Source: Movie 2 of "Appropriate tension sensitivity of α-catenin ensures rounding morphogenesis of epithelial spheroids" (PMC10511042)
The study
The authors ask what the tension sensitivity of α-catenin does in three-dimensional epithelial morphogenesis. α-Catenin links cadherin to actin at adherens junctions and binds vinculin when pulled. They use R2/7 cells, an α-catenin-deficient subclone of the human colorectal cancer line DLD-1, stably expressing wild-type or mutant mouse αE-catenin.

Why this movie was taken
It compares wild type with point mutants having different levels of increased tension sensitivity for vinculin binding. Dispersed cells (100 per well) were seeded in non-adherent round-bottomed wells and filmed from above in phase contrast; there is no fluorescent marker. Eight panels, each a separate well. Top row, left to right: WT, R326E, R548E, R551E. Bottom row: 3RE (R326E/R548E/R551E), M319G, L378P, M319G/L378P. The printed clock (hours:minutes) runs from 00:00 to 48:00 over 49 frames, so about one frame per hour. Scale bar 100 µm.

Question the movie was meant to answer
How does the arrangement and outline of the cell mass change over time in each cell line, and does it differ between wild type and the mutants?

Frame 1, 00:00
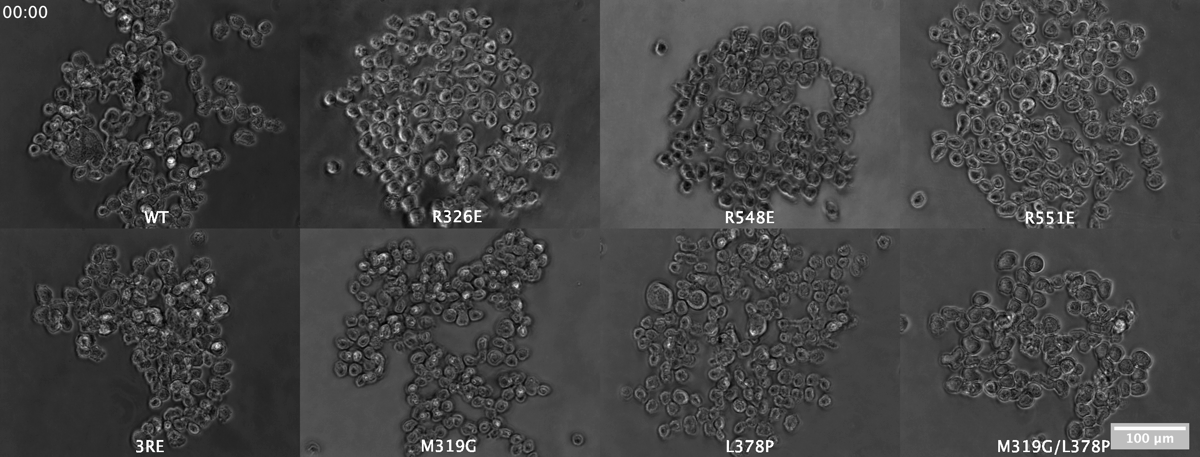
These cells build an epithelium through cadherin adhesion. In adherens junctions, cadherin binds β-catenin, which holds αE-catenin, and αE-catenin connects the complex to actin. Known from other work, myosin pulling on this link unfolds part of αE-catenin's middle region and exposes a vinculin site, and bound vinculin strengthens the hold on actin. R2/7 cells lack their own α-catenin, so the introduced mouse protein supplies this link in every well. The mutants have different levels of increased tension sensitivity, probably because the vinculin site opens under less force. Because the wells offer no adhesive substrate, the cells can mainly pull on each other, so the shape of the mass should reflect the balance between junction adhesion and cortical contraction.

At 00:00 all eight lines are still loose collections of individually outlined cells that have settled into the well bottom but not become a tissue. Most cells are rounded, as expected after dissociation, and gaps separate many of them, although some touch in pairs or short chains, as in the strands beside the WT group. Phase contrast cannot tell whether those contacts are already cadherin junctions. The R326E and R548E groups are rounder, and WT and 3RE more ragged, but this early difference probably reflects how the cells settled rather than α-catenin function.

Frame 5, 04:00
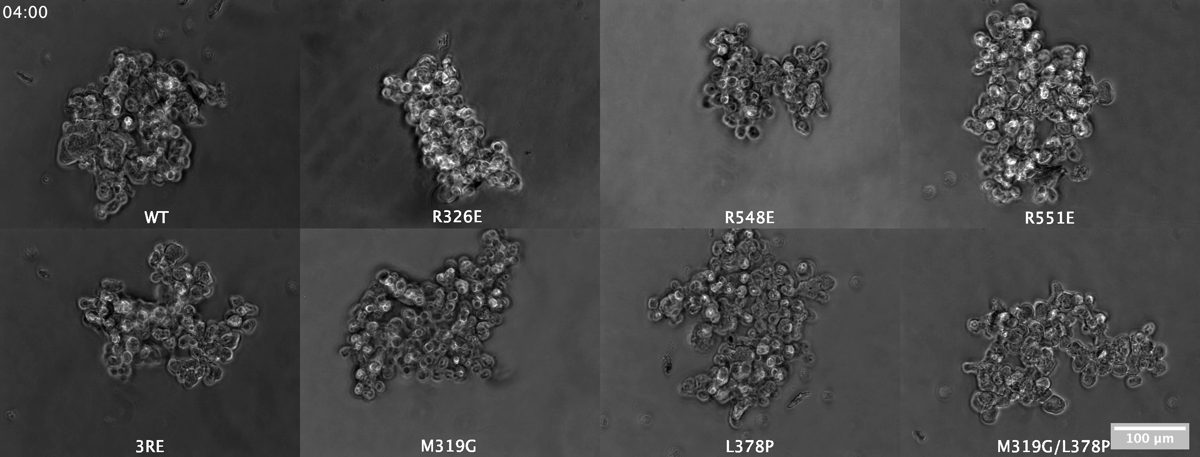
In all eight wells the cells have moved from lying side by side to holding on to one another, so that loose scatters have become cohesive but uncompacted aggregates. R326E shows this best: its separate cells join into clumps and chains by 02:00, then draw together into a dense, elongated mass by 04:00. Cadherin binding between neighbours probably makes these contacts, and cortical contraction probably helps pull them in, although sliding down the round well bottom would also gather cells. Brighter, overlapping cell outlines suggest that cells are piling into layers.

Individual cells still bulge at the edges, so junctions have not yet flattened them into a smooth surface. The aggregates also remain pliable: R548E goes from elongated to compact to two-lobed within hours. R326E and R548E now cover the least area, while L378P, R551E and M319G stay broad, roughly 1.6 to 1.9 times as large, and 3RE and M319G/L378P are irregular. With shapes this changeable, the ranking cannot yet be tied to tension sensitivity.

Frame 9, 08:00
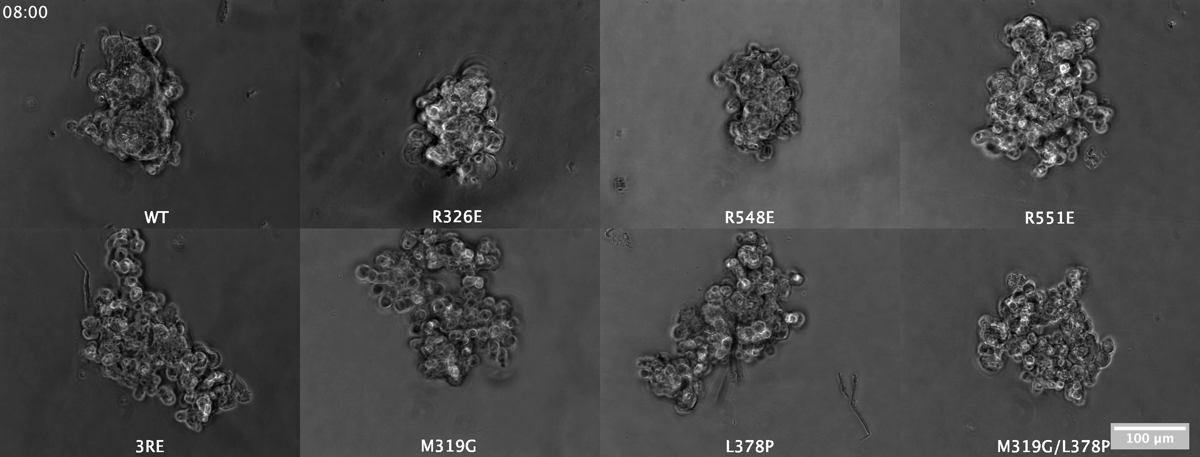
The cell masses are moving from simply holding together to compacting, and the lines are beginning to differ in how far they get. WT, R326E and R548E go furthest: WT draws in its open, branched shape after 05:00, R548E closes the notch between its lobes by 07:00, and R326E shortens from an elongated mass into an oval. Inside WT and R548E, separate cell outlines fade into continuous patches. Neighbours are probably widening their cadherin contacts as cortical actomyosin pulls through α-catenin, although cell layering would also blur outlines. Round cells still rim these masses, so the surface is not yet a smooth epithelium.

R551E tightens only modestly. 3RE and L378P remain elongated, and M319G stays loose, with a gap between its cells. M319G/L378P trails a long arm until 07:00, then appears compact at 08:00; so fast a change may be folding rather than contraction. A link between weaker compaction and increased tension sensitivity is possible, but still tentative.

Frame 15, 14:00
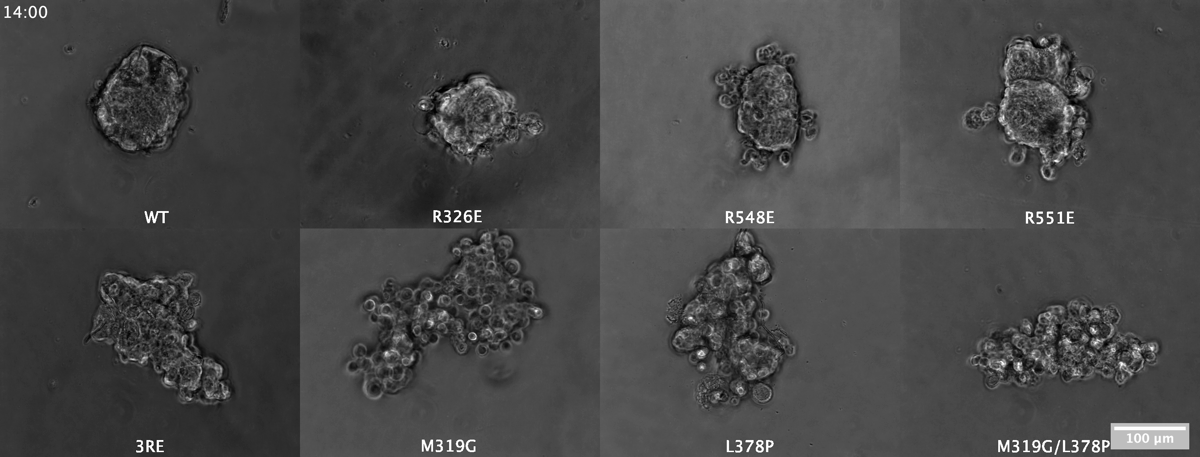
WT, R326E and R548E cells now behave as one tissue. Between 09:00 and 13:00 their bulging cells flatten into a shared, bright-edged boundary, and WT becomes a smooth, egg-shaped spheroid, still tapered at one end. Widening junctions and cortical tension passed from cell to cell probably give the mass this surface tension. Round cells left outside R326E and R548E may be weakly adhesive or dying.

R551E is late rather than weak: after 10:00 it compacts locally, and by 14:00 it has two smooth lobes that have not rounded into one. L378P also forms small compact nodules, but they stay separate. 3RE blurs its cell outlines while staying elongated and angular.

M319G and M319G/L378P cells mostly remain distinct beads, apart from patches in M319G where outlines briefly blur at 10:00-11:00. M319G/L378P opens from compact into an arc by 13:00, so its earlier compactness was folding. So far these cells cohere with little compaction, perhaps because altered α-catenin transmits or organises tension poorly; with one well each, this remains tentative.

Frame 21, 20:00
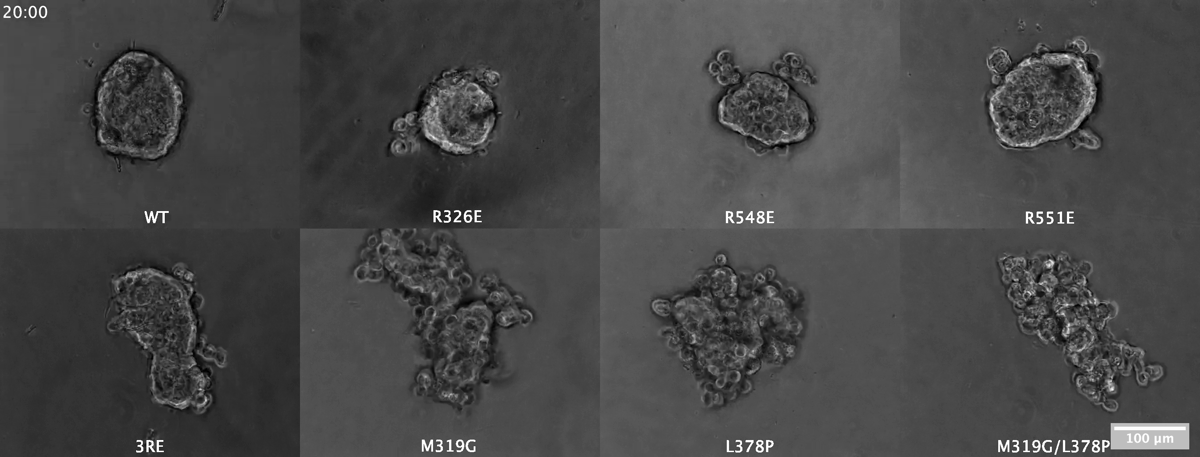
R551E cells now act like a cohesive, fluid tissue: their two lobes lose the waist by 15:00-16:00 and merge into one smooth oval. The merging suggests that cells can still exchange neighbours while surface tension, probably from cortical actomyosin linked through junctions, shrinks the exposed boundary. WT hardly changes shape, so its compact form is stable. R326E and R548E gain smoother edges, yet round cells still cling outside, apparently not integrated.

3RE resolves into a larger mass and a round lobe by 16:00; their neck then broadens, giving one bent, partly smooth-edged body by 20:00. This slower rounding could mean junctions that resist rearrangement, or simply a less favourable starting shape.

M319G cells begin to compact, late and in patches: cell outlines blur within local clumps from 15:00, leaving two lobes joined by a narrow bridge. L378P's nodules gather into a broader, still bumpy mass. M319G/L378P only bends and reorients as a beaded chain, so its tension probably stays local.

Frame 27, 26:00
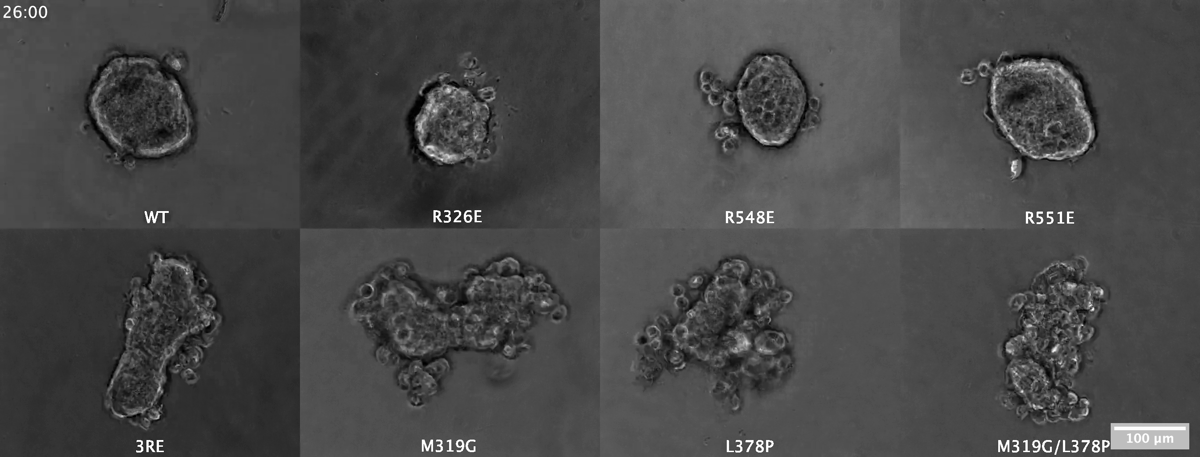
The cells in the compact lines are now maintaining a tissue, while the slower lines compact within local groups without rounding as a whole. WT, R326E, R548E and R551E keep one coherent body as they turn or wobble in the well, so junctions probably balance cortical tension around the surface. R551E lengthens and bends slightly by 25:00, then appears as a broad oval at 26:00; tilting could explain much of this. Round cells still cling outside.

3RE cells share a continuous boundary and fine-textured interior, yet the body stays elongated after six hours. Compaction and rounding are therefore separable: the cells adhere tightly but may exchange neighbours slowly, perhaps because their junctions are stiff.

M319G's narrow bridge broadens by 26:00, joining its lobes more fully, and L378P keeps dense nodules among loose cells. M319G/L378P is no longer only beads: a smooth-edged nodule emerges at one end, so these cells can compact locally, supporting tension that stays local.

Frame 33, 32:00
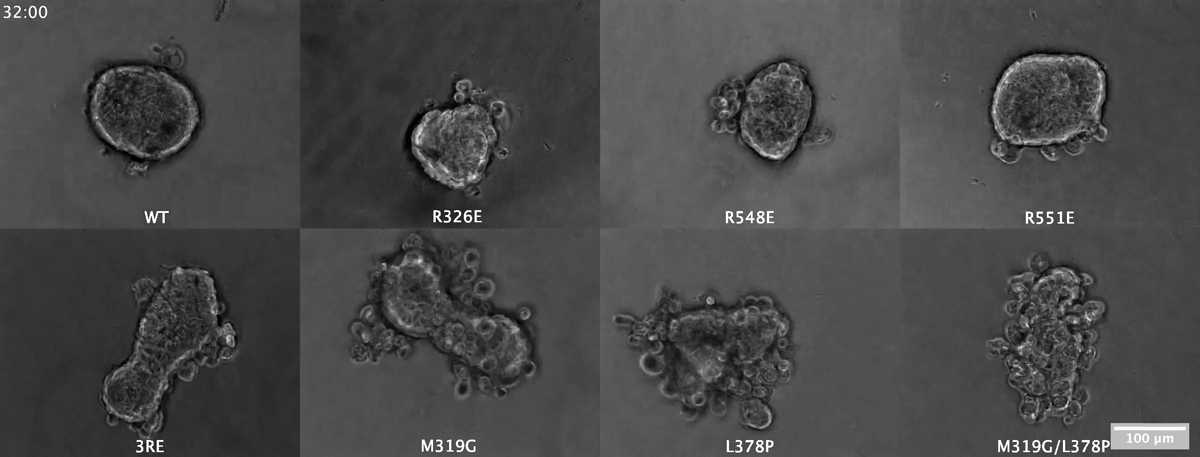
M319G cells are now compacting in larger groups. After the mass turns at about 29:00, its two lobes gain smooth, bright-edged boundaries by 32:00, while rounded cells remain outside. Well-connected cells probably form a compact core, with tension shared along its edge, and leave weakly adhesive or dying cells at the rim. The lobes still do not merge, so the broader bridge I noted at 26:00 did not mark the start of rounding.

3RE cells likewise keep a continuous, smoother boundary around a dumbbell-shaped body. Its lasting neck supports slow neighbour exchange after compaction, although stiff junctions remain a guess.

L378P keeps a dense, angular core with loose cells around it. M319G/L378P tumbles as a beaded mass, then shows a more continuous core at 32:00; a new viewing angle could explain so late a change.

WT smooths its remaining corners, and R548E and R551E stay compact. R326E shows a one-sided indentation at 32:00 and a short dark furrow running inward from another part of its edge at 31:00-32:00; both may reflect turning or a shallow fold.

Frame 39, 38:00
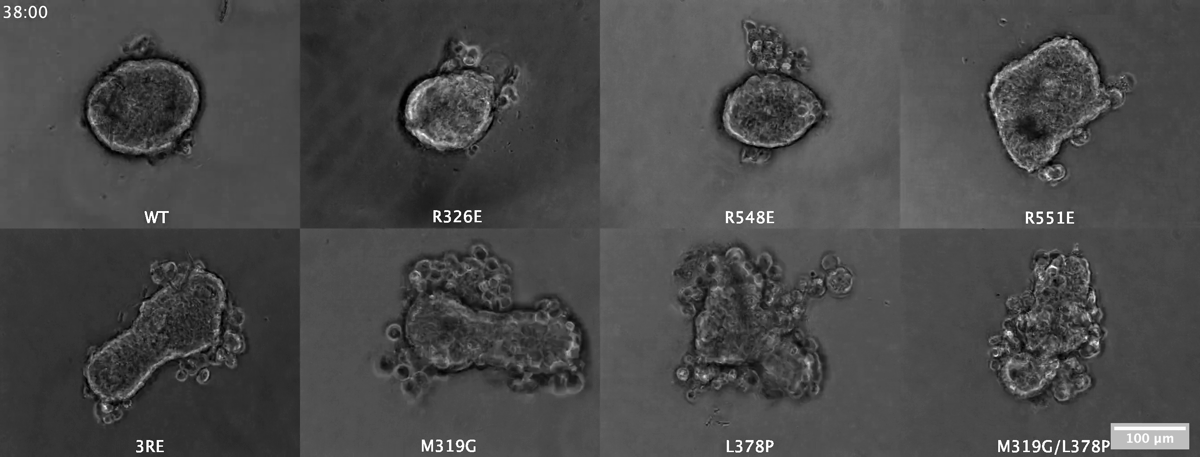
The compact tissues mostly hold their shape while they grow: WT's outline encloses about 13% more area than at 32:00 and nearly 40% more than at 14:00, probably because its cells divide, though flattening or fluid inside could add. The slower lines sort into tight cores and loosely attached cells. M319G shows this best: its two lobes become a dumbbell with one nearly continuous edge and a broad neck by 38:00, while many rounded cells cling outside in grape-like groups. Tension probably now runs along the whole core without yet rounding it. 3RE's neck is slightly broader, but its larger lobe has widened too, so growth alone could explain it.

L378P tumbles, revealing a dense angular core and a separate rounded lobe: cells compact within each, but the units do not fuse. M319G/L378P likewise shows a smooth nodule at one end from 33:00 while the rest stays lumpy, so tension still looks local.

R551E drifts from a broad oval to an angular body with a concave side by 36:00-38:00; slow turning, uneven growth or uneven contraction could explain this. WT remains smooth, and R326E's indentation disappears, consistent with turning. R548E's outer cells have become a larger cluster that holds together but stays unincorporated.

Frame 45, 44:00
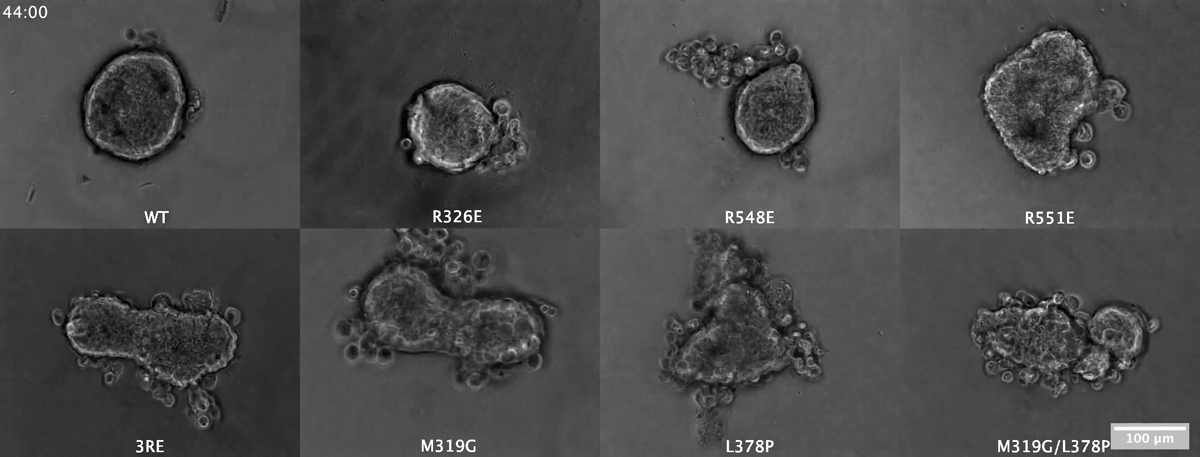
The slower lines continue to differ in what their cells can do after compacting. 3RE's neck persists as its lobes enlarge, leaving a thick, peanut-shaped body whose constriction has not clearly become shallower; any neighbour exchange is too slow to round it. M319G's core swings round by 42:00 and bends at its waist, but the lobes do not merge. Its cells therefore hold together as one flexible body, while tension along the edge is probably too weak, or neighbour exchange too slow, to round it.

L378P tumbles at 39:00, then keeps a triangular dense core with bumpy, loosely packed extensions. In M319G/L378P, the smooth nodule becomes a distinct sphere beside a still-lumpy body, with a smaller nodule between them at 44:00, so compaction still works within units rather than across them.

R551E's concave side sharpens into a notch by 43:00-44:00 with little turning, so this is probably a real asymmetry rather than a tilted view. WT and R326E stay compact, but a dark furrow cuts in from R326E's edge from 39:00 onward, perhaps a fold that has not closed. R548E's outer cells spread into a chain and cover more area than at 38:00; this accumulation suggests that they divide or are still being shed, rather than all dying.

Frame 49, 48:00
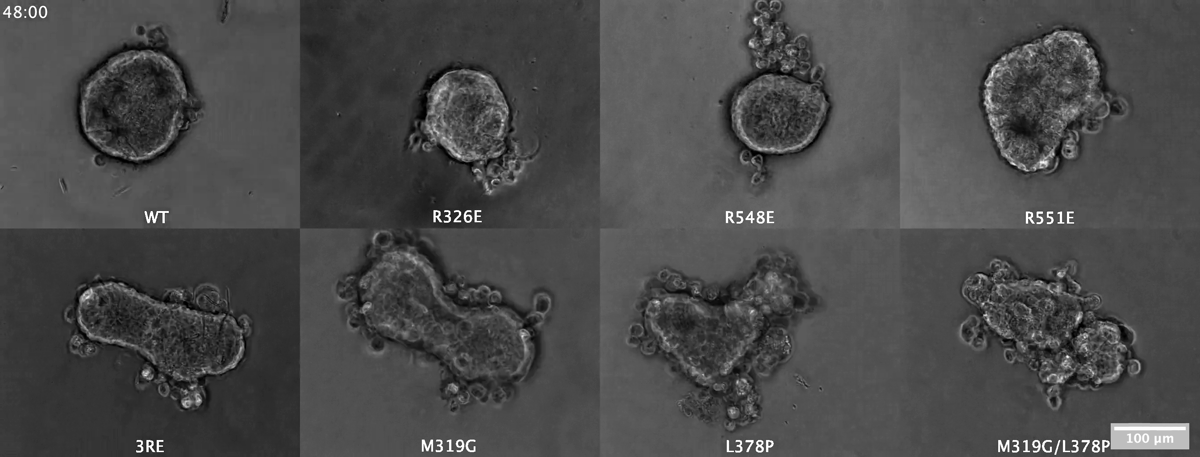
At the end of the movie, cells in every line hold together, but the lines differ in whether they round up as one tissue. WT stays a smooth spheroid, and R326E and R548E remain compact. R548E's main body turns sharply between 47:00 and 48:00 and its chain of outer cells swings round with it, so those cells are attached, though not incorporated. R551E's notch becomes shallower, through slow rounding or growth, and its cells look drawn out radially around a dark centre, perhaps becoming columnar.

3RE is a smooth-edged body nearly twice as long as wide that keeps a shallow waist. M319G's lobes enlarge within one continuous outline, but its waist stays about as wide as at 44:00. L378P keeps a sharper-edged, heart-shaped core and a separate lobe. M319G/L378P stays lumpiest: as the mass rolls, its sphere shows a bumpier face and still does not merge.

Excess tension sensitivity could lock junctions in a vinculin-bound state, hindering tissue-wide rearrangement. This movie shows neither vinculin nor force, and has one well per line. In the study's other movies, however, L378P also fails to gather in three long V-shaped wells, where 3RE forms compact ovals, so L378P's defect is not just an unlucky starting layout.

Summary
Cadherin, β-catenin and αE-catenin couple neighbouring cells' actin, so tension made in one cell can spread through a tissue. With no adhesive substrate, the cells mainly pull on each other. At 00:00 all lines are loose collections of rounded cells; by 04:00 they cohere, and by 08:00 WT, R326E and R548E are compacting. WT cells form a smooth, egg-shaped spheroid by about 14:00 and stay compact to 48:00, probably because junctions balance cortical tension around the surface, while their outline grows by roughly half, probably through division. R326E and R548E stay compact with outer cells attached. R551E cells compact later, fuse two lobes by 20:00, then become clearly concave by 38:00. 3RE cells compact but stay elongated, with a shallow waist at 48:00. M319G cells form two smooth, joined lobes from about 32:00. L378P and M319G/L378P cells compact within local units that never form one smooth body. Excess vinculin binding could hinder tissue-wide rearrangement, but the movie shows neither vinculin nor force.

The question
The movie answers this partly. Arrangement and outline clearly differ between these wells. All start scattered (00:00) and compact to different degrees (08:00). At 26:00, 38:00 and 48:00, WT, R326E and R548E are rounded or oval; R551E is smooth-edged but asymmetric; 3RE is an elongated body with a waist; M319G is two-lobed; L378P has an angular core with loose or lobed attachments; and M319G/L378P is lumpiest. With one well per line, different starting layouts and tumbling, this movie alone cannot show that the mutations cause the differences or rank shapes against tension sensitivity. The study's other movies help: WT rounds again in a second round-bottomed well, parental DLD-1 cells mostly gather into rounded bodies even from long strips, and L378P fails to gather in three of three long V-shaped wells. A poor starting layout is therefore an unlikely full explanation for L378P. 3RE forms compact ovals in those wells, so its elongation here is a milder, layout-dependent effect.

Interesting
1. Compaction and rounding separate. 3RE cells share a continuous edge by 26:00 yet remain nearly twice as long as wide at 48:00; their neck broadens by about a quarter from 32:00, but the lobes grow too. Junctions may resist neighbour exchange. The shape difference is clear; the mechanism is a guess. The study's fusion movie fits it for a stronger mutant: a WT spheroid pair merges into one oval within 9 hours, while an L378P pair only touches. Repeating this for 3RE, with and without vinculin, would test it.

2. R551E fuses into an oval but does not stay rounded. It bends at 25:00, looks oval at 26:00, is notched by 43:00-44:00 and partly fills in by 48:00. The early changes could be viewing angle; the late notch persists with little turning, so I am moderately sure it is real. Uneven contraction or uneven growth could cause it, since its area rises by about half after 17:00. Light-sheet imaging with myosin and division reporters could separate these.

3. Rounded cells remain attached outside compact cores, notably in R548E and M319G. In R548E their cluster roughly doubles in area between about 26:00 and 44:00, so they are not simply dying leftovers: they probably divide or are shed from the core. Known from other work, DLD-1 cells that fail to join spheroids had lost α-catenin (PMC5773514), so these cells may have lost the introduced protein. α-Catenin staining, death dyes, and re-aggregating them would test this.

